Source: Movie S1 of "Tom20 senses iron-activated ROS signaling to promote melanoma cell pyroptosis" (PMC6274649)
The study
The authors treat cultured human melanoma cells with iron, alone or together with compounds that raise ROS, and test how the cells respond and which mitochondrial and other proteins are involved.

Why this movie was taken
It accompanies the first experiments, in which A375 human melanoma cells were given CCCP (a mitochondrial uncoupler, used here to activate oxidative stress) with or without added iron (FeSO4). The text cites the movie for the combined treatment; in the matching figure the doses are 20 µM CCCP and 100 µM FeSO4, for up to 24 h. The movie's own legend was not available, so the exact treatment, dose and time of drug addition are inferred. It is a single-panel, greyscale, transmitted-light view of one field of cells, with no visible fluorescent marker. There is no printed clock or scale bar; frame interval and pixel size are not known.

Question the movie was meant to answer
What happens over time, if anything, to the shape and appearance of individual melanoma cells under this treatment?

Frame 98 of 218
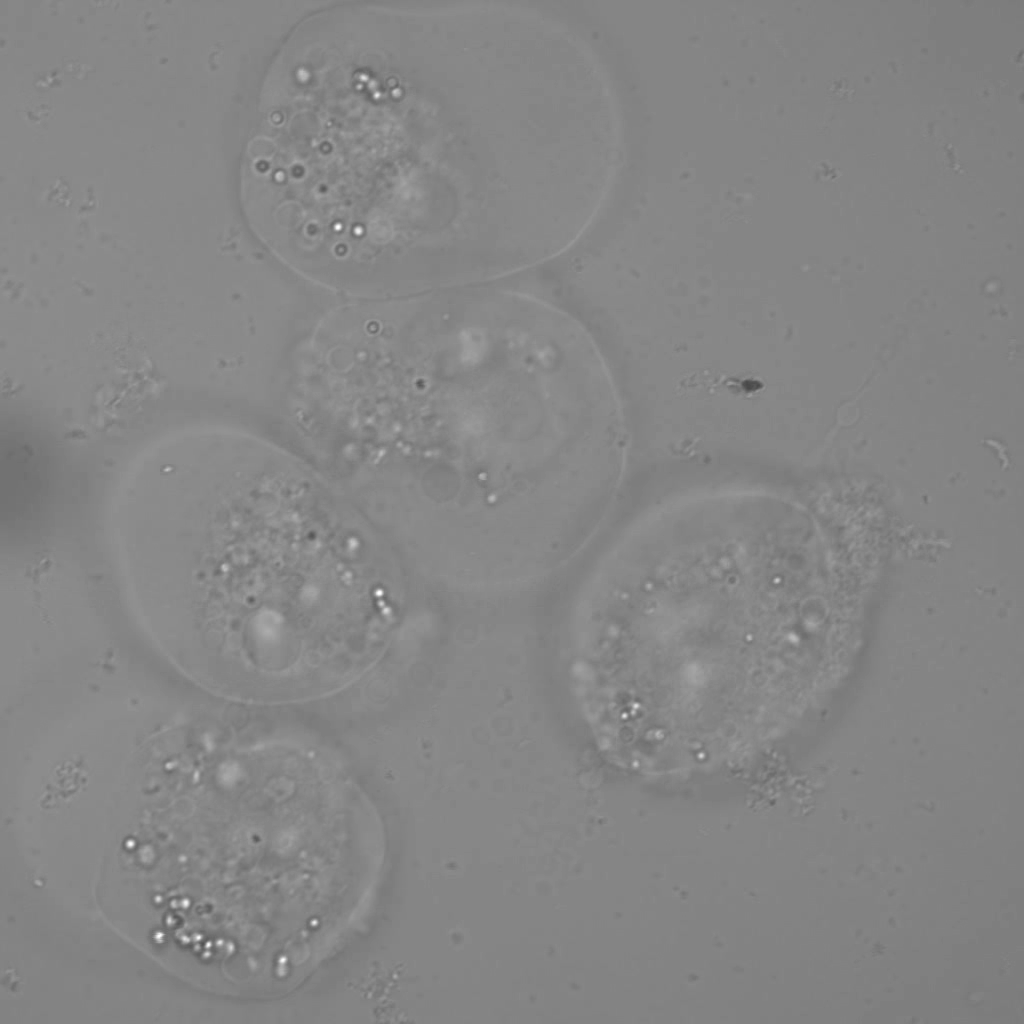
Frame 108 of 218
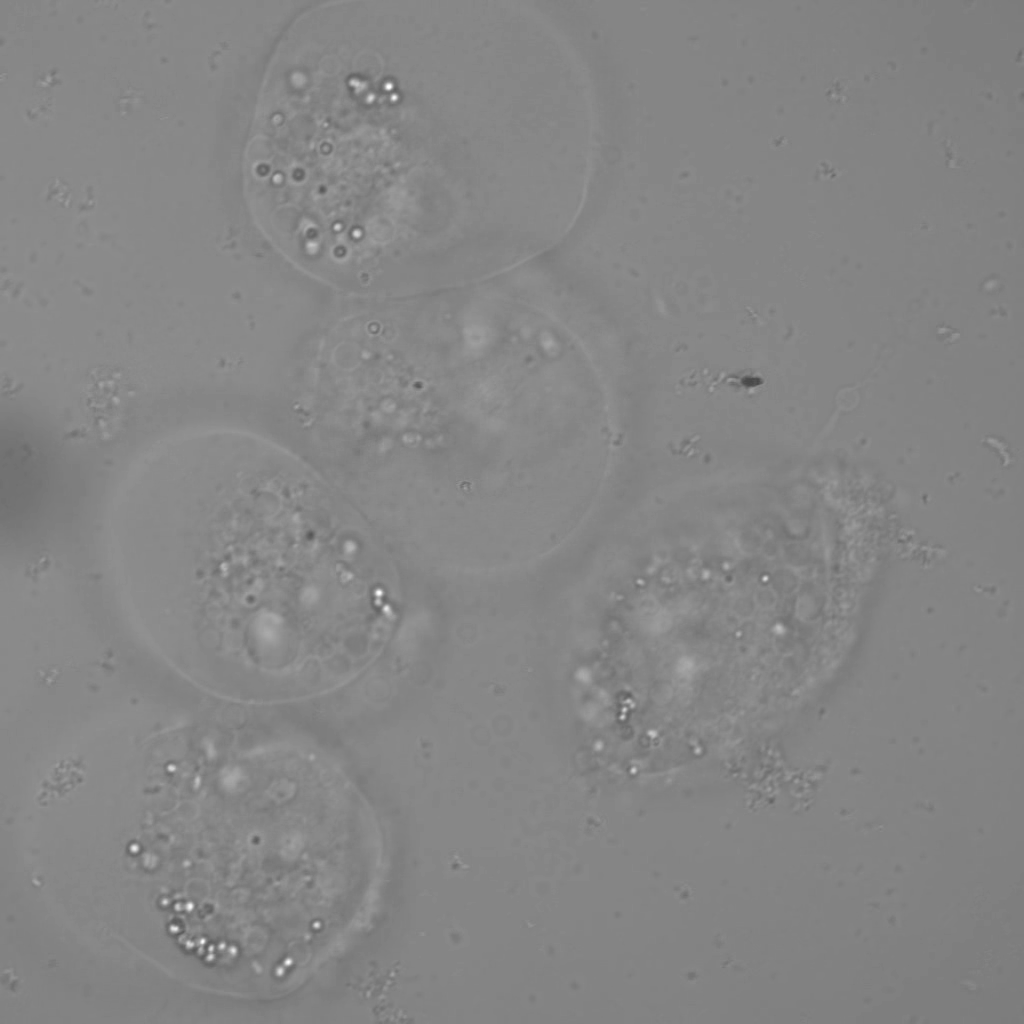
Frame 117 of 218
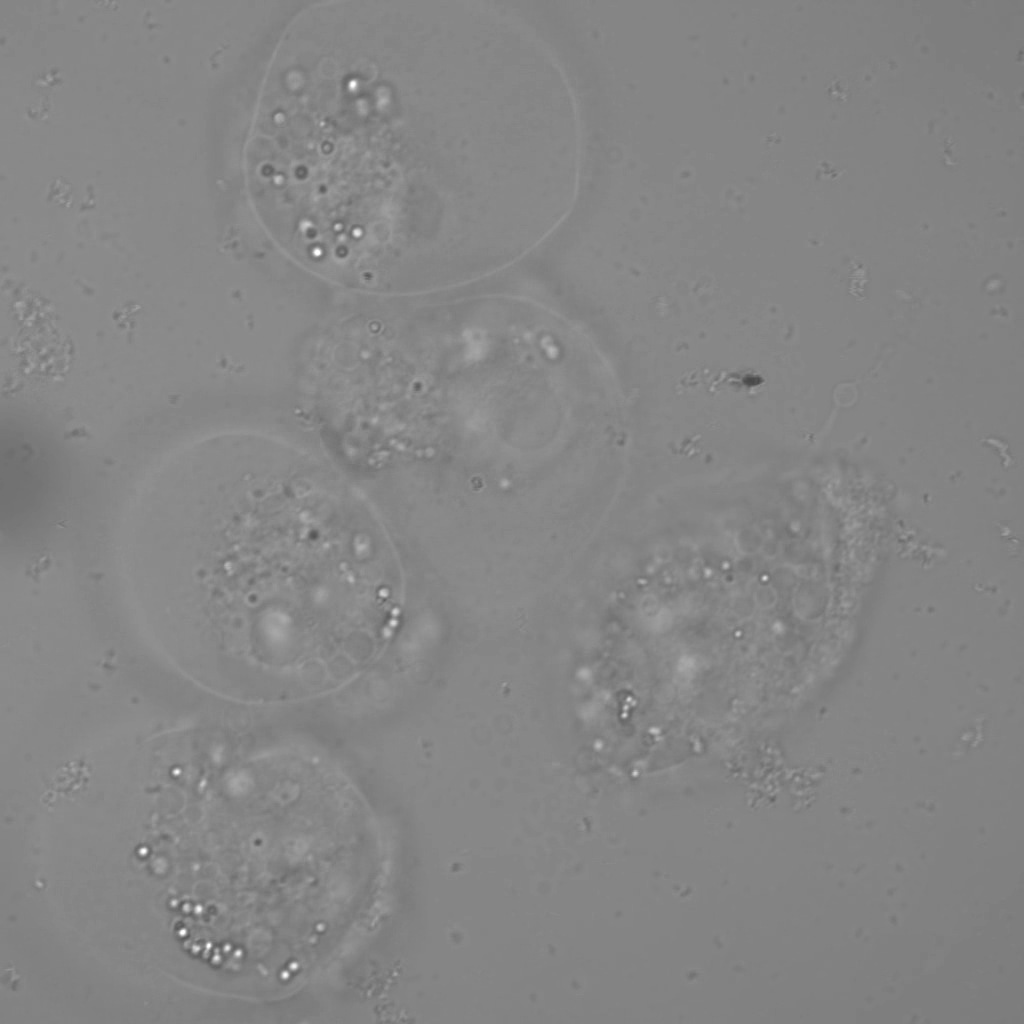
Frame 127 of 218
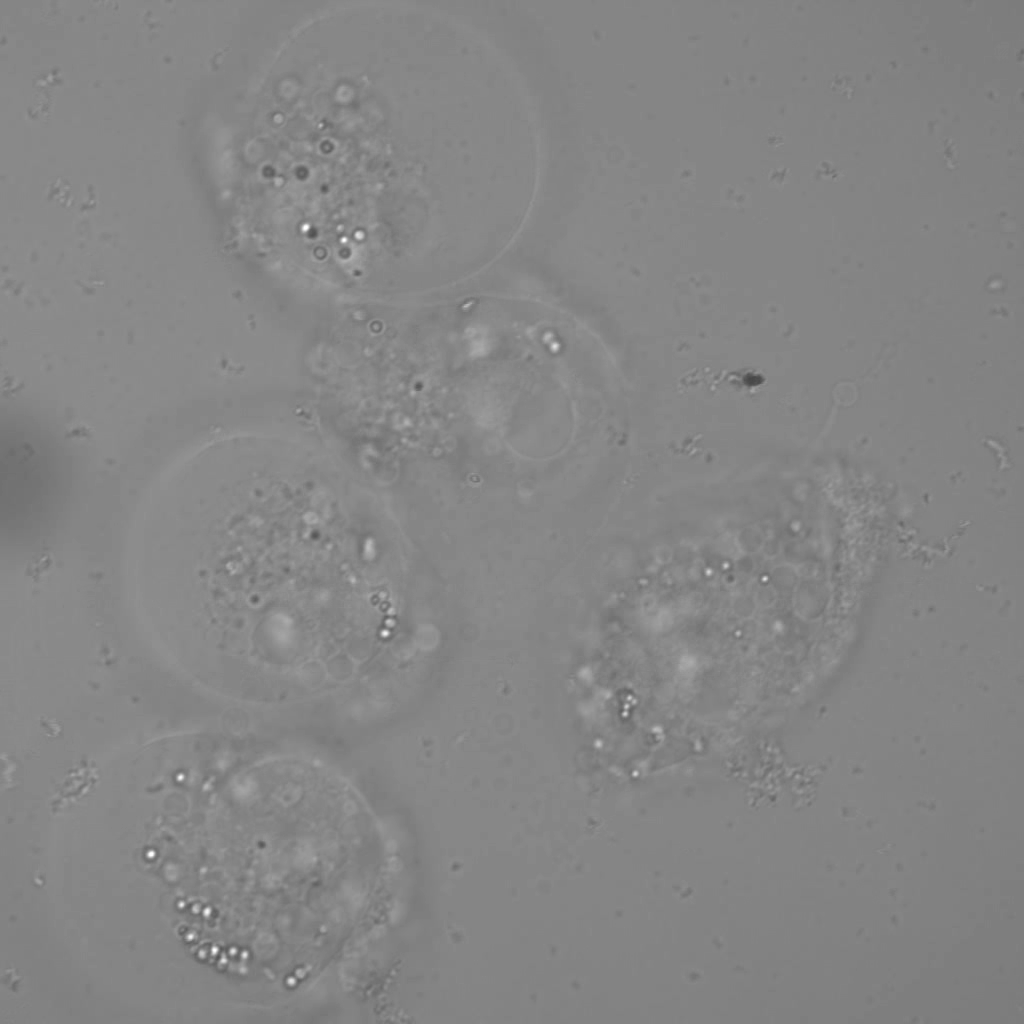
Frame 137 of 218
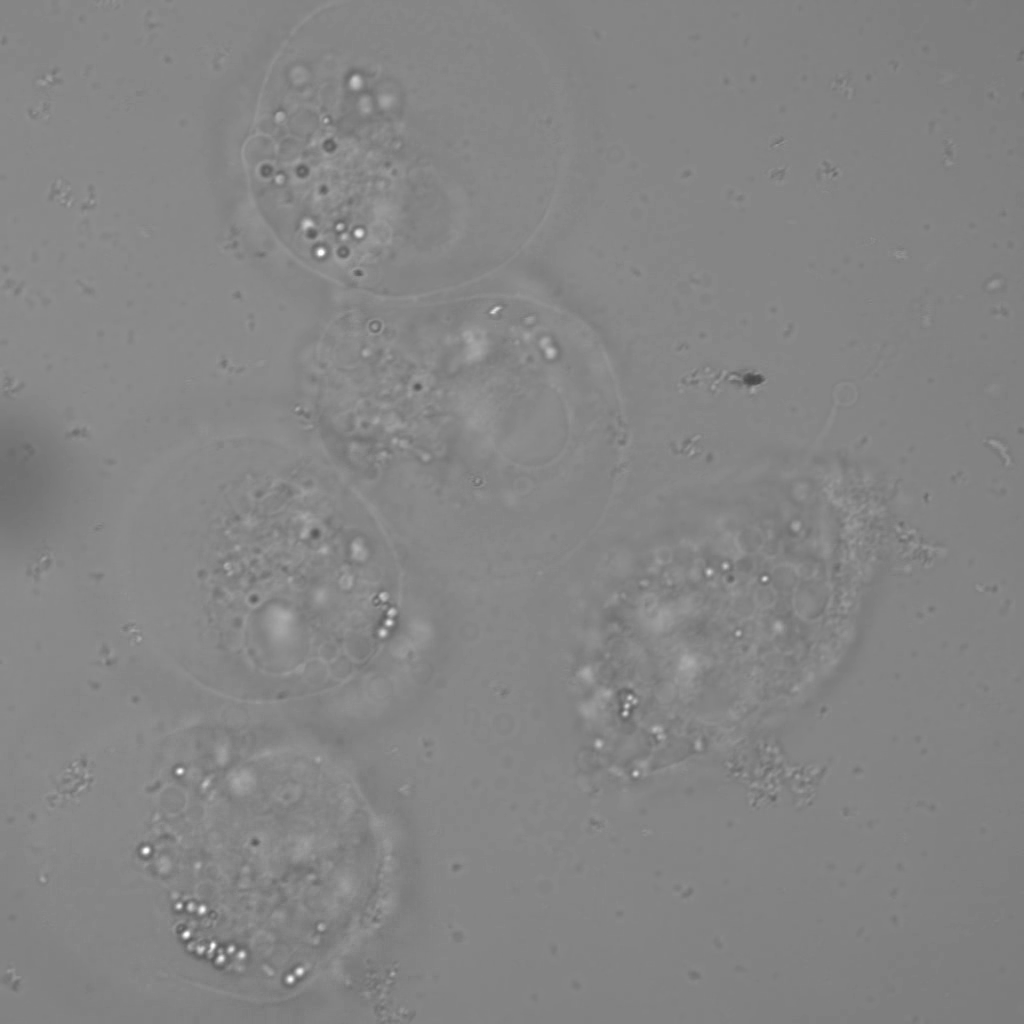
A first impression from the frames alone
Seal failure follows a neighbour-to-neighbour order, as if it spread. Seen: abrupt single-frame changes occur at about frames 101 (spindle), 115 (second, which ballooned toward the spindle cell), 128 and 129 (top and third, both touching the second), and 137 (bottom, touching the third). Each new failure is next to an earlier one, and the second cell's two neighbours fail within a frame of each other. Earlier notes called this staggered failure but did not remark on its spatial order. Known from other work: ferroptotic death can spread between cells as a wave. Inference: released iron, oxidised lipids or contents, or the mechanical jolt of a neighbour's collapse, could trigger the next cell. Caution: with five cells, counting these contacts, roughly a quarter of random orders would look contiguous, so this is only a lead.

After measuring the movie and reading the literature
Ballooned cells' burst order: spread is not shown
Five dying melanoma cells swell and then collapse one after another, and some touching cells are visibly tugged when a neighbour collapses, but an order that chance gives about a quarter to a third of the time in five cells cannot show that collapse spreads.

What this movie cannot do comes first. Showing that collapse spreads needs many cells, isolated controls, a membrane-impermeant dye and a deliberate rupture. There is one field of five cells, and its order test is uninformative: 23% of random orders are contiguous if the spindle and second cells count as touching, and 33% do at least as well if they do not. Two cells failing within a frame of each other is expected about half the time.

The events are real. In 5 of 5 cells the granules rearrange abruptly, at frames 101 (spindle), 115 (second), 128 (top), 129 (third) and 137 (bottom), while background debris stays still. Bright scan bands recur every 29 frames; no locking to them was found.

The chain has two breaks. The spindle cell is separated from the second by a gap that had been widening, and the second cell does not move when the spindle fails. Top and third do not touch, and third is motionless when top fails a frame earlier.

Some touching cells are tugged by a collapse: 3 of 6 touching exposures are clear, 1 borderline, 2 absent, against no excess shift in 14 of 14 non-touching pairs. But in two of the three the tugged cell had already failed. Of three still-intact touching neighbours only third was clearly jolted. Its rim turned from expansion to retraction at that moment, and it failed 14 frames later; top failed at nearly the same lag with no jolt. So a jolt is neither an immediate nor a necessary trigger here, and slower hastening is untested.

History favours individual clocks. All five cells had ballooned before any failed, and four of five rims were already drifting before frame 101. Ballooning began roughly in the reverse order, but with five cells this is inconclusive. That each cell fails autonomously is an inference, put at about 70%; a diffusible signal that crosses gaps is not excluded.

The paper uses end-point images and bulk assays, and nothing found in it treats order. Ferrostatin-1 does not lower LDH release, and Z-VAD does, which weakens a lipid-peroxide wave without testing spread. Contact spread and trigger waves are established for ferroptosis, vesicle spread for GSDMD pyroptosis, and a preprint reports mechanical stress in final rupture. What remains is a small descriptive note on tugging. Interest is low.

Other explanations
1. Mechanical hastening through contacts, ~13%. For: 3 of 6 touching exposures clearly jolt and 0 of 14 non-touching; third's rim reverses at 115; a preprint finds ballooned pyroptotic THP-1 cells need added mechanical stress for full rupture. Against: in 2 of the 3 clear jolts the moved cell (second) had already failed; only 1 of 3 live recipients was clearly jolted; top failed 13 frames after second with no jolt; third failed 14 frames after its jolt; the first step is across a gap with no jolt.
2. Diffusible or membrane-borne spread (iron, lipid peroxide, gasdermin vesicles), ~12%. For: it could cross the gap and act with a lag; known for ferroptosis and GSDMD pyroptosis. Against: 5 of 5 cells swelled before any failure; ferrostatin-1 does not lower LDH release, though bulk LDH does not test spread and does not bear on gasdermin vesicles. Untested: no reporter, no chelator.
3. Imaging artefact sets the timing, ~5%. For: flash bands at 97 and 126 precede 101 and 128/129. Against: steady background, changes confined to cells, 115 and 137 far from flashes, Rayleigh p 0.47 (n=5, weak). Light damage from the scan is untested.

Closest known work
Nearest to the claim: PMC11947162 (opened by keyword). Light-induced GPX4 loss; ferroptosis passes to touching cells with a delay, depends on distance, blocked by iron chelation, reported for ferroptosis and not for its apoptosis control. Same: neighbour-to-neighbour order with delay. Differs: untreated bystanders, lipid-peroxide reporter, many cells, statistics.
PMC11639682 (opened by keyword): ferroptotic ROS trigger waves, about 5.5 um/min. Differs: erastin, large fields, iron-tunable speed.
PMC12916272 (opened): commentary on GSDMD pores carried by vesicles to bystanders, without contact. Differs: GSDMD, naive recipients.
PMC11527205 (opened; preprint): nearest to the jolts; ballooned pyroptotic cells need mechanical stress for full rupture. Differs: applied flow, not a neighbour's collapse.
PMC5682879 (opened): pyroptotic death and swelling precede and separate from lysis; fits delayed individual lysis.
PMC5216131 (opened by keyword): GSDME (DFNA5) ballooning in time-lapse; passages read do not treat order.
PMC7644276 (Riegman 2020, ferroptosis propagates independently of rupture): not available, title only, from reference lists.
Left as new: only the descriptive remark that a collapsing ballooned cell can tug a touching one (3 of 6 exposures, one field); no new biology established.

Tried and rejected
Stage or focus jump as cause: rejected. Locking to the 29-frame flash: not found, n=5. Radial max-min contrast as a rupture score: uninformative for top and third; replaced by masks and rim kymographs. First high-gain view saturated. Loose granule patches overlapped neighbours' balloons; redone with tight patches and quiet-frame limits, which reduced the claim 'touching neighbours jolt' to 3 of 6 clear. Contiguity under three contact graphs: 0.23, 0.33, 0.30. Ballooning order against failure order: tau -0.40, inconclusive, would not support either side. Speed of spread: impossible without interval or scale.

